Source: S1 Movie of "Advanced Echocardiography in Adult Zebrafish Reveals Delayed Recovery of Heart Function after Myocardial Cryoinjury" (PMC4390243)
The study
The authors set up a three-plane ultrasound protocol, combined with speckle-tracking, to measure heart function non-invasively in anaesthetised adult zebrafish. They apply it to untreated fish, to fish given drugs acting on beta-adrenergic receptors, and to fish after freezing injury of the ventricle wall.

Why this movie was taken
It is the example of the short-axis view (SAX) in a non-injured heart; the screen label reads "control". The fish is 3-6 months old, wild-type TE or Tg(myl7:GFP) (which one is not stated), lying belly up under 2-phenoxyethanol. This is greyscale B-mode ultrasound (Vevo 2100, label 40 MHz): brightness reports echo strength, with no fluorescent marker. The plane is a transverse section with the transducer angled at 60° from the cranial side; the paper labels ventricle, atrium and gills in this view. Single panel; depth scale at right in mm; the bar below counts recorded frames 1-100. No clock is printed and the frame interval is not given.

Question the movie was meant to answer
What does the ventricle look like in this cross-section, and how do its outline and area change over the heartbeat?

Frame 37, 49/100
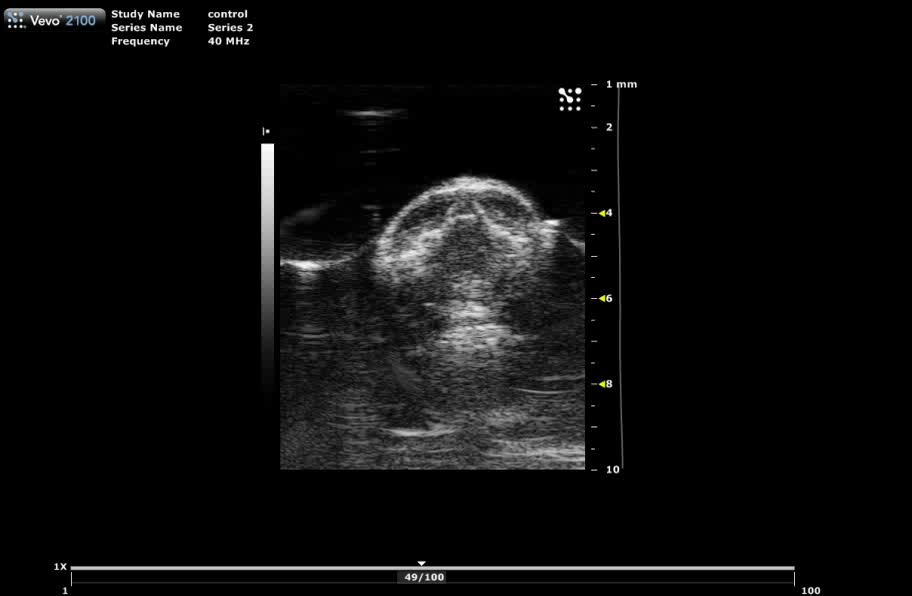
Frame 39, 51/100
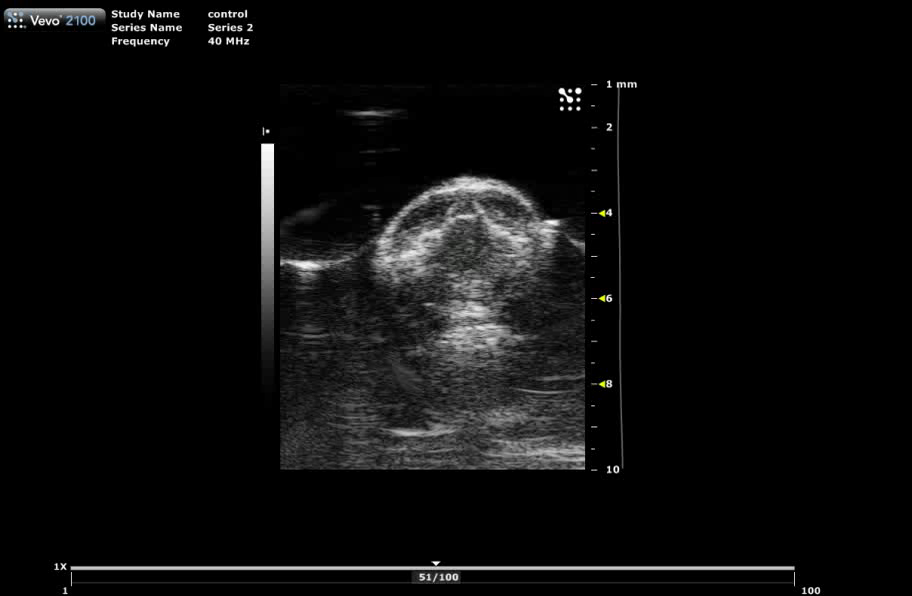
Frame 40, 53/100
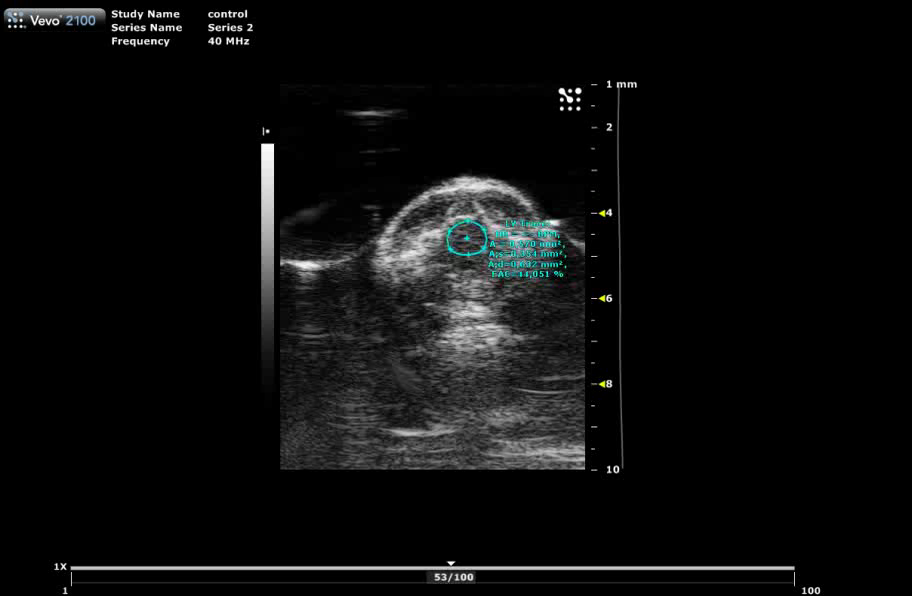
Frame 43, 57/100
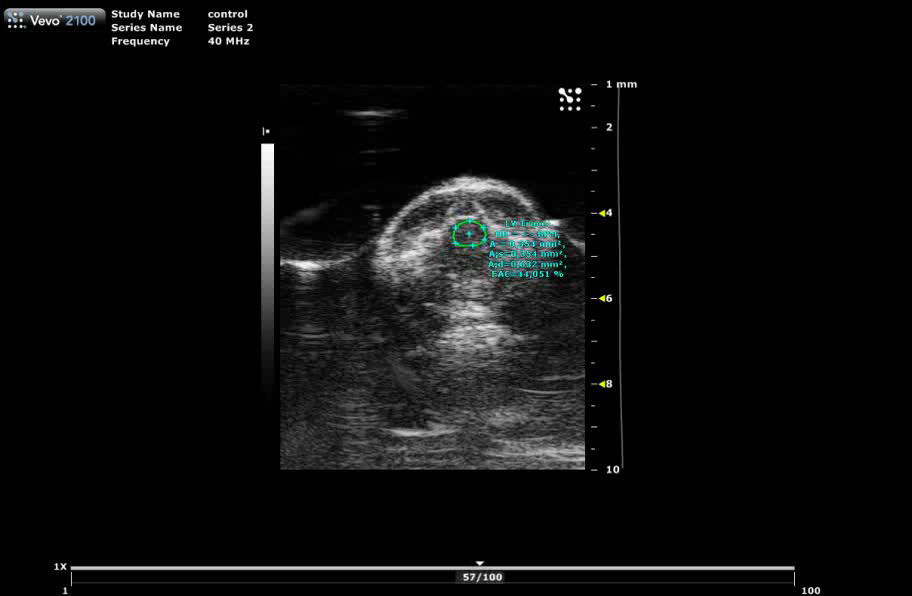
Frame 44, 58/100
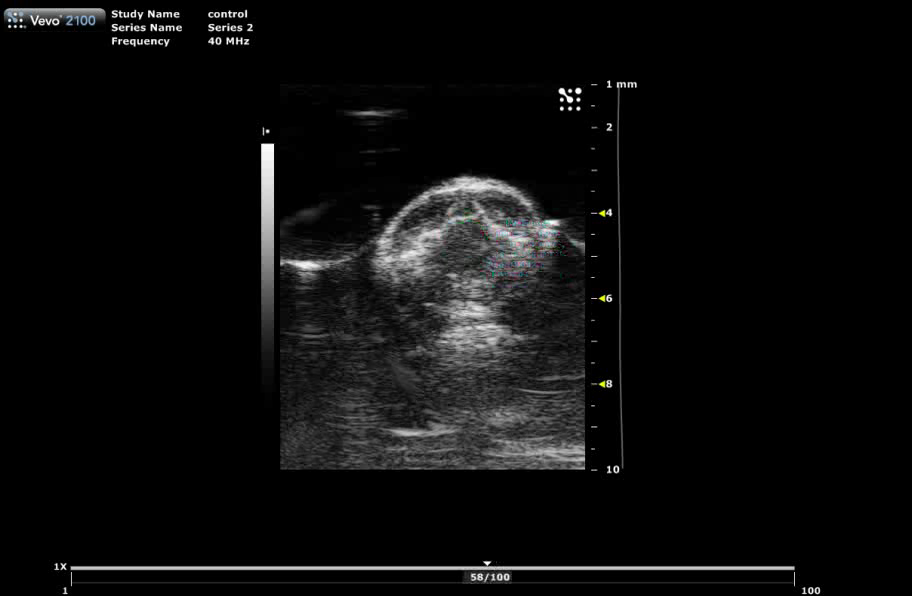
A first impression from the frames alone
The intermediate ventricle areas fit straight-line interpolation between one diastolic and one systolic contour, so the traced contraction has almost no independent time course. The readout gives 0.570 mm² at clock 53, apparently 0.511 at clock 54 (blurred) and 0.354 at clock 57, with 0.632 listed for diastole. Their square roots, which scale with linear size, are 0.755, 0.715, 0.595 and 0.795. If the diastolic contour sits at clock 52, which is missing from the file, size falls by 0.040 mm per recorded frame at every step, within rounding. The outline is absent at clock 51, and the systolic outline at clock 57 is drawn in a different style from the earlier ones, as expected for a hand-set end contour. A beating ventricle would be expected to speed up and slow down. Notes 6 and 7 suspected interpolation; this arithmetic makes it a specific, testable case. The 44% area change then rests on two contours, and neither shortening speed nor the order of border motion can be read from the frames between.

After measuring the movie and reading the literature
Drawn heart outline is interpolated between two tracings
The outline that appears to shrink with the beating fish heart is almost certainly drawn by the scanner software as an even blend between one relaxed and one contracted outline, so its in-between frames say nothing about how fast or in what order the heart wall moves.

What could not be tested comes first: neither the scanner software nor its manual was available, and the raw ventricular border was too faint to retrace. That the software makes the in-between outlines is therefore an inference.

What is seen is that the outline on this control short-axis movie shrinks almost evenly, where a beating ventricle would be expected to speed up and slow down. It reads 0.570, 0.511, 0.455 (or 0.456) and 0.354 mm2 at clocks 53, 54, 55 and 57. The first reader predicted 0.456 for the unread frame if it was clock 55; it is, and the value matches. All three in-between frames fit, while linear area, a smooth cosine or another starting frame miss.

The pixels mostly agree. All six outline handles travel near straight lines, with a residual of 0.36 pixel on paths of 2 to 10 pixels, and the drawn area matches the readout within about 2%. The small residuals are one-sided, however, so the fit is not perfect; the colour change of the last outline may cause this.

The long-axis S2 movie is the only other trace opened with this tool, and it behaves alike. Its first outline is red and the next seven are cyan. Straight-moving points require one shape constant, and three of three clear readouts give it within 0.001. The four blurred ones are compatible but were not read blind. Red and green mark end-diastole and end-systole in the paper's figures.

The raw echoes add little. In neighbouring beats inward motion falls mainly near clocks 51 to 54, but some returns near 57, and the method, though it recovers a planted shrinkage, sees only a small part of the motion.

The paper's numbers are unaffected. It computes FAC, FS, SV and EF from systolic and diastolic area with the LV Trace tool and takes motion and timing from separate speckle-tracking. The movie's areas fit the published control means. The interpolation itself is not stated in the passages read. The nearest opened paper carries two hand contours through the cycle by image registration (PMC2736165), and later zebrafish work also uses two endpoint areas (PMC5278526).

The observation is confirmed and its reading supported in two of two traces, but it concerns a display feature of analysis software. It warns against taking shortening speed or the order of wall motion from these outlines.

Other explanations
1. Each frame traced independently (hand or edge detection) with truly linear shortening: about 3%. For it: short window, one-sided residuals. Against: handles near straight lines in S1, one shape constant in S2, cyan for all in-between frames.
2. Speckle or edge tracking: about 1%. Against: tracked curves in Fig 2C-F speed up and slow. Raw flow in the traced region over neighbouring S1 beats (2 to 4 frame pairs per bin) shows compression at phases 21, 0 and 1 (-0.0071, -0.0097, -0.0033 per frame) and none at 2 to 4 (+0.0043, +0.0004, +0.0009). Contrary detail: compression returns at phase 5 (-0.0049 +/- 0.0021), and the total is about -0.02 against the roughly -0.5 implied by the contour, so real motion is strongly underestimated although planted shrinkage was recovered. Weak support only.
3. Linear interpolation of area, cosine easing, or a different diastolic frame: off by 0.006 mm2 or more.

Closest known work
Nearest opened: PMC2736165 (passages), cardiac MRI, hand contours at end-diastole and end-systole carried to all frames. Same two-contour idea; differs because image registration fills the gap, so filling rates can be measured. Left as new: only that these zebrafish clips show straight-line filling.
PMC5278526 (passages): adult zebrafish, FAC from two endpoint areas, wall motion from VevoStrain; interpolated outlines not mentioned there.
PMC4274112 (passages): zebrafish cryoinjury echocardiography; nothing on interpolation found.
PMC3407217 (passage): mouse FAC from areas in diastole and systole.
Four searches found no paper describing LV Trace interpolation; the manual (ref 40) is the likely description and was out of reach.

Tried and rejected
A first contour fit caught overlay text at frame 42 (right edge 5.7 px off) and was refitted with limited radius. Clocks estimated from the marker were noisy and replaced by the drop-every-fourth rule. M-modes gave no border to retrace. Size-linear prediction overshoots S2 slightly; the quadratic allows for the changing shape. S2 edges were too coarse to test.

